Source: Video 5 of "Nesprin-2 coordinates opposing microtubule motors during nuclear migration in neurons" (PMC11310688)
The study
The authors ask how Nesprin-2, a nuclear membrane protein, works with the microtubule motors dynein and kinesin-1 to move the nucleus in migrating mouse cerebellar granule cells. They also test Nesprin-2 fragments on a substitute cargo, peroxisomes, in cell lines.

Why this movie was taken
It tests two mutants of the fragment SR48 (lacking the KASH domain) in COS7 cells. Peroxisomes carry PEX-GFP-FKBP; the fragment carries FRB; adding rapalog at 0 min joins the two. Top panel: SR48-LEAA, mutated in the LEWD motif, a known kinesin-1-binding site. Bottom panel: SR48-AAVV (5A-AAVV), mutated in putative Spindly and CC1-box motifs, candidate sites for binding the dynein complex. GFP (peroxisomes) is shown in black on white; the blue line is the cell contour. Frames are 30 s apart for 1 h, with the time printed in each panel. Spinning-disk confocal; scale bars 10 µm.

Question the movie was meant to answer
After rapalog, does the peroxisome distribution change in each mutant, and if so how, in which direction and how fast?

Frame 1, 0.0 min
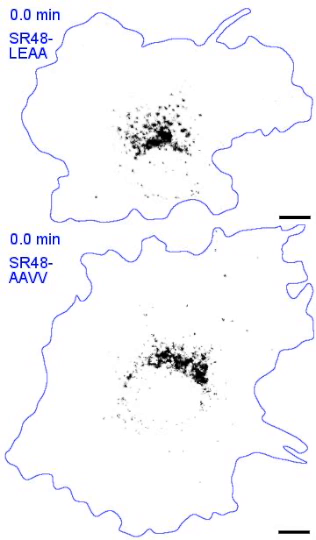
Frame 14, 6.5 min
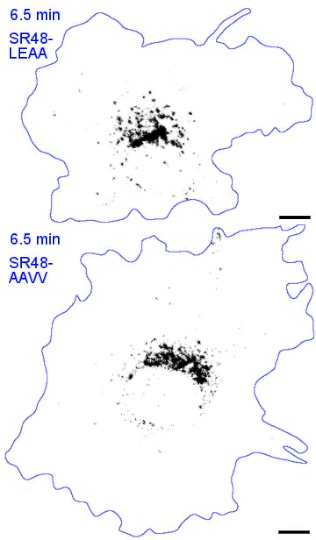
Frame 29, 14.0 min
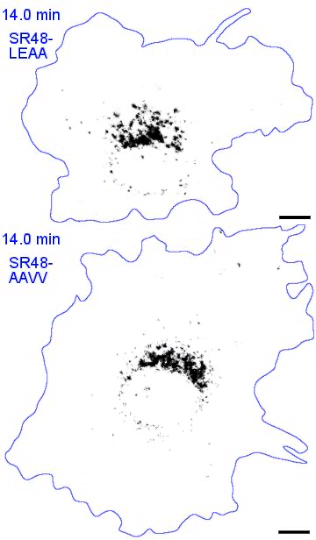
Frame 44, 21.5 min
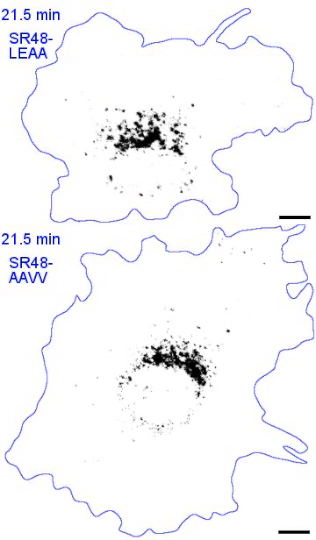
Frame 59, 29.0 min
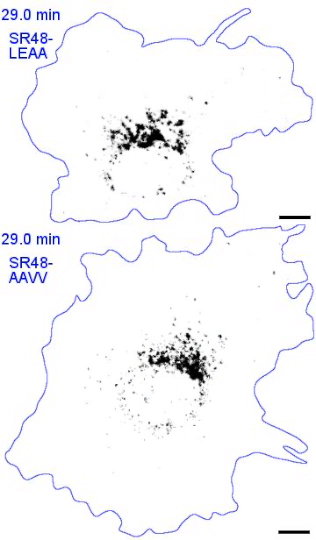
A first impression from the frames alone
Peroxisomes hold for about 25 min, then the whole pool drains: a threshold-like release. Seen: from 0 to about 25 min the crescent barely changes although single peroxisomes already reach the edge. Fraying starts near 25 min, the crescent breaks up by 34.5 min and most of the pool has dispersed by about 45-57 min. Established: a kinesin-1 run over these distances takes around a minute, so travel time cannot explain the lag. Inference: release may need a minimum number of active motors per peroxisome. Slow SR48 loading, slow relief of kinesin-1 autoinhibition, or loss of a tether or of dynein opposition could set that threshold. Early runs to the edge suggest that usable tracks exist before the bulk release.

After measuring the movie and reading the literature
Long wait before mutant-driven peroxisomes leave cell centre
In one cell, peroxisomes tagged with a Nesprin-2 fragment that barely binds dynein and only weakly binds kinesin-1 stayed beside the nucleus for about 25 minutes and then emptied outward over about 20 minutes, one side before the other, but nothing in the movie shows why they waited.

The tests that would settle the cause cannot be run: the movie has no SR48 or kinesin signal, no expression level and only one AAVV cell. What follows is a measured wait with an untested cause.

In that one cell, peroxisomes do wait. The crescent holds about 0.9 of the visible signal until 24 min, frays from 25-26 min, is about half empty at 40 min and nearly gone by 55-60 min. The wait survives changes of mask and display threshold. Outside counts, radius, far fraction and frame-to-frame change stay flat until about then, so saturation is not hiding large early loss. A small leak of about 4% precedes release.

Three parts of the first account do not hold. The pool does not drain as a unit: the left half is half gone at 32 min, the right at 41.5. The early edge spots are present from the first frame and do not build up before release, so they say little about early motor loading. And a threshold is not shown: a plain delay of about 20 min followed by ordinary loss fits as well as a steep switch.

The other outward-moving cells wait too, 2 of 2 measured: Kif5B about 5.5 min and wild-type SR48 10 min, against 29 min for AAVV, one cell each. Single AAVV runs are almost as fast as Kif5B runs in the paper, 0.51 against 0.58 um/s, so speed does not explain the wait. AAVV pulls down only about a fifth as much kinesin-1 as wild type. Slow build-up of active kinesin-1 against perinuclear confinement is therefore the best guess, at about even odds. Against it: the two sides leave ten minutes apart, and in MRC5 cells AAVV peroxisomes make occasional runs within 30 min of rapalog. Low expression in this cell or a regional tether remain open.

The paper plots this cell every 15 min in Fig. S3F, central to 30 min and spread afterwards, and calls it slow movement. It reports the weak kinesin binding but does not link it to a wait. Earlier COS7 work with active kinesins scored peroxisomes at 30 min. What is left as new is the onset time and side-by-side order in one cell.

Deciding test: tagged SR48 and kinesin on peroxisomes in many AAVV cells, relating each departure to its motor signal.

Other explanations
1. Cell-specific low SR48-FRB expression or late local drug exposure, about 25%. For: n = 1, no expression readout. Against: only indirect; Kif5B is fast in another cell.

2. Tether, crowding or track geometry that gives way regionally, about 15%. For: left then right emptying, slight brightening of the right; in Fig. S3E the cell outline differs between time points while the movie outline is fixed. Against: no microtubule channel in the movie; no direct sign of a tether.

3. Loss of dynein opposition, about 5%. For: about 0.2 of p150 binding remains (Fig. 2I), and peroxisomes may have native dynein. Against: wild-type SR48, which binds dynein fully, starts earlier in its cell.

4. Saturation, focus or mask artefact, about 5%. Against: several measures agree at three thresholds and three masks.

The paper's wording 'slow movement' is partly right, since net spread is slower than Kif5B, but it leaves out the wait.

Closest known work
Nearest: PMC11310688 (source, opened): same cell, coarse radial curves, 'slow movement'. Left as new: onset about 25 min, emptying width about 21 min, left-before-right order, in 1 cell.
PMC6533058 (opened): active KIF5C teams disperse COS7 peroxisomes by 30 min; cites 2-15 pN needed to leave the perinuclear region. Same assay and a basis for confinement; the passages read give fixed endpoints, no lag.
PMC9581516 (opened): same assay with kinesin-6, scored at 30 min.
PMC8353518 (opened): inducible kinesin tails in neurons, axon-tip accumulation at about 90 min; different cargo and geometry.
PMC9365671 (abstract only): adaptors activate kinesin-1 but landing rate stays low.
My 10 searches found no report of a delayed release with a Nesprin-2 fragment (limited to open titles and abstracts). Efremov 2014 was searched for and not retrieved.

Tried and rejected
Rejected: exponential escape from time 0; repeated frames; early loss hidden by saturation; mask or threshold dependence of the wait; early edge runs as triggered escape. My own first argument, that the high exponent k = 6 supports a threshold, came out against: delay-only models fit as well. My earlier remark comparing 2 um/min with 1 um/s was misleading: the 1 um/s is wild-type SR48, AAVV runs at 0.51 um/s, and even Kif5B spreads only about 3.4 um/min net. Fixed dots at the top edge are outline residue, masked in later counts. BicD2 mask fits are meaningless. A check failed with a script error.

